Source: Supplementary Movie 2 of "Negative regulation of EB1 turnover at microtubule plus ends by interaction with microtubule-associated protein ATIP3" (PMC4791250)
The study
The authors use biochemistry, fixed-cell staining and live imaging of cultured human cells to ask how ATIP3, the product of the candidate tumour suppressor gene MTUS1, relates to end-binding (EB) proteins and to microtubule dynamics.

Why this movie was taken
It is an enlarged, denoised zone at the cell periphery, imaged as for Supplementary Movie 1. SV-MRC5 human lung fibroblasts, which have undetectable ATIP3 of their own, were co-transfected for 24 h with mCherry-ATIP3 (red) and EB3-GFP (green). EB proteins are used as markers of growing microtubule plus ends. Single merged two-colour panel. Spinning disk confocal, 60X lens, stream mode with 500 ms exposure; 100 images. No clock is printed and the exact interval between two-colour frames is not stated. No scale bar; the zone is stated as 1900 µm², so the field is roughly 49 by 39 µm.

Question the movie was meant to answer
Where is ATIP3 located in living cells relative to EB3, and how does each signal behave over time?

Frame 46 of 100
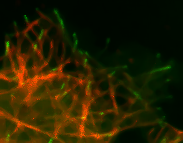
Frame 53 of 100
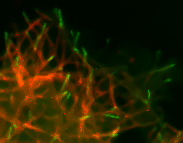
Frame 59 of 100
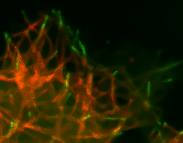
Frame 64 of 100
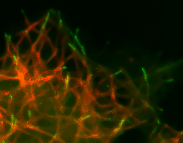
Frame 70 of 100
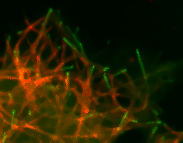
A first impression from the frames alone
Receding ATIP3 strands carry a compact ATIP3 spot at the end and no EB3 comet. Frames: long ATIP3 strands draw back by up to about 5 µm, two with a bright compact ATIP3 spot at the receding end, while a junction thickens next to them. Known: some lattice-binding proteins can be pushed along by, or accumulate at, depolymerising ends. Inference: ATIP3 may be swept up by shortening ends, which could slow shrinkage; a curled bundle end, an unzippering junction or retracting membrane tubule are alternatives.

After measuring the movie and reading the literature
ATIP3 riding on shrinking microtubule ends
Neither of the two bright ATIP3 spots found at frames 53-59 can be followed on a receding strand end, but the paper's third movie shows ATIP3 collecting on some shrinking microtubule ends, which the authors already report.

The claim was that ATIP3 strands draw back with a compact ATIP3 spot at the receding end, perhaps because ATIP3 is swept up by shortening microtubules. The deciding test, tubulin and ATIP3 together, cannot be run on these files. The test the finding set itself, spot brightness against distance receded, came out against it here: 0 of 2 spots can be followed on a moving end.

The strand loss is real. Over frames 57-59 the middle strand of the right-hand mesh fades along about 4 µm, without an EB3 comet on that stretch, while the junction broadens and a comet arrives on the junction side. A lower strand thins more slowly and carries no spot. The first spot stays within a pixel of one place from frame 46 to 65; it brightens between frames 54 and 57, which favours the finding, but it was equally bright before the window. The second is three pixels in a single frame, in a denoised movie with about 132 isolated bright pixels per frame, and is not distinguishable from noise in the raw recording. A faint, fast end spot could still have been erased.

Supplementary Movie 3 shows that the idea itself is sound in another cell line. Three followed ends carry a bright spot into the lattice ahead. An automatic search found a bright end on 8 of 17 receding fronts at a loose threshold, 7 of 8 at a strict one and 4 of 4 long ones, all in one cell. Many weaker fronts had no bright end, so I do not claim it for every shrinking microtubule. The load grew with distance in only 1 of 3 tracks, stayed without a significant trend in one, and fell in one. Load did not predict speed in any of the three, so slower shrinkage is untested at best.

The authors already state that ATIP3 'accumulates at the end of shrinking microtubules in living cells', with two examples in Supplementary Figure S2B. They use the present movie only to show that ATIP3 is absent from growing ends. Figures 2, 3 and 5 add nothing on shrinking ends.

Seen: strand loss, a stationary spot, a one-frame spot, and end enrichment in one Movie 3 cell. Untested: whether the lost strand was one shortening microtubule or a bundle member slipping into the junction, and what holds ATIP3 at the end. Full-length ATIP3 on dynamic purified microtubules would settle the mechanism. As a discovery this scores low: the particular event is mostly misread and the general behaviour is already in the paper.

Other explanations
1. True backtracking on these two strands (about 12%). For: the paper shows ATIP3 can do it and spot 1 brightens in frames 54-57. Against: it does not move; spot 2 lasts one frame. Denoising and 500 ms exposure could hide a dim fast spot.
2. Bundle unzipping or merging into the junction (about 30% as a contributor): the junction broadens as the strand fades, and the fading is not a resolved tip-to-base front. Needs a tubulin channel; cannot be run.
3. A comet arriving at the junction, adding ATIP3-bearing lattice there (possible contributor): green rises at the strand base.
4. Focus change or membrane tubule (under 5% each): neighbours stay sharp and global intensity is stable.
5. Load slows shrinkage: speed against tip brightness gives rho -0.41, -0.03, -0.13 in three tracks, none beyond the shift null. 0 of 3; not supported and underpowered.

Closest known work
PMC4791250 (source; opened): same protein and same behaviour, reported from Movie 3 in GFP-ATIP3 HC-7 cells. It differs only in cell line, tag and movie, and gives no load-against-distance measurement in the passages read. What is left as new is small: the load rose with distance in 1 of 3 tracked ends. PMC8147298 (review; opened by keyword): EB1, KIF2A and MCAK links; no statement on ATIP3 at shrinking ends in the passages found. PMC2749209 appeared in checks, not opened. Checks returned no closer paper; searches cover only open papers' titles and abstracts.

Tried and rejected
Kymographs on four paths in this movie found no moving bright front; the same kind of plot showed clear fronts for 3 of 3 Movie 3 spots, but exposure, magnification and denoising differ, so this control is imperfect. The bright vertical bundle's end stays put in frames 56-66. An automatic front search was run last: in this movie it flagged 7 of 19 components as loaded, none of the 19 in the right-hand mesh at frames 53-59, so it missed even the strand loss and is not evidence about the spots. On the time-reversed movie it gave a similar number (16), so its hits here are not above that control. In Movie 3 the reversed control gave 6 components against 17, five or six of them the same moving spots seen backwards, so it is not a clean null there. One script failed and was rerun.

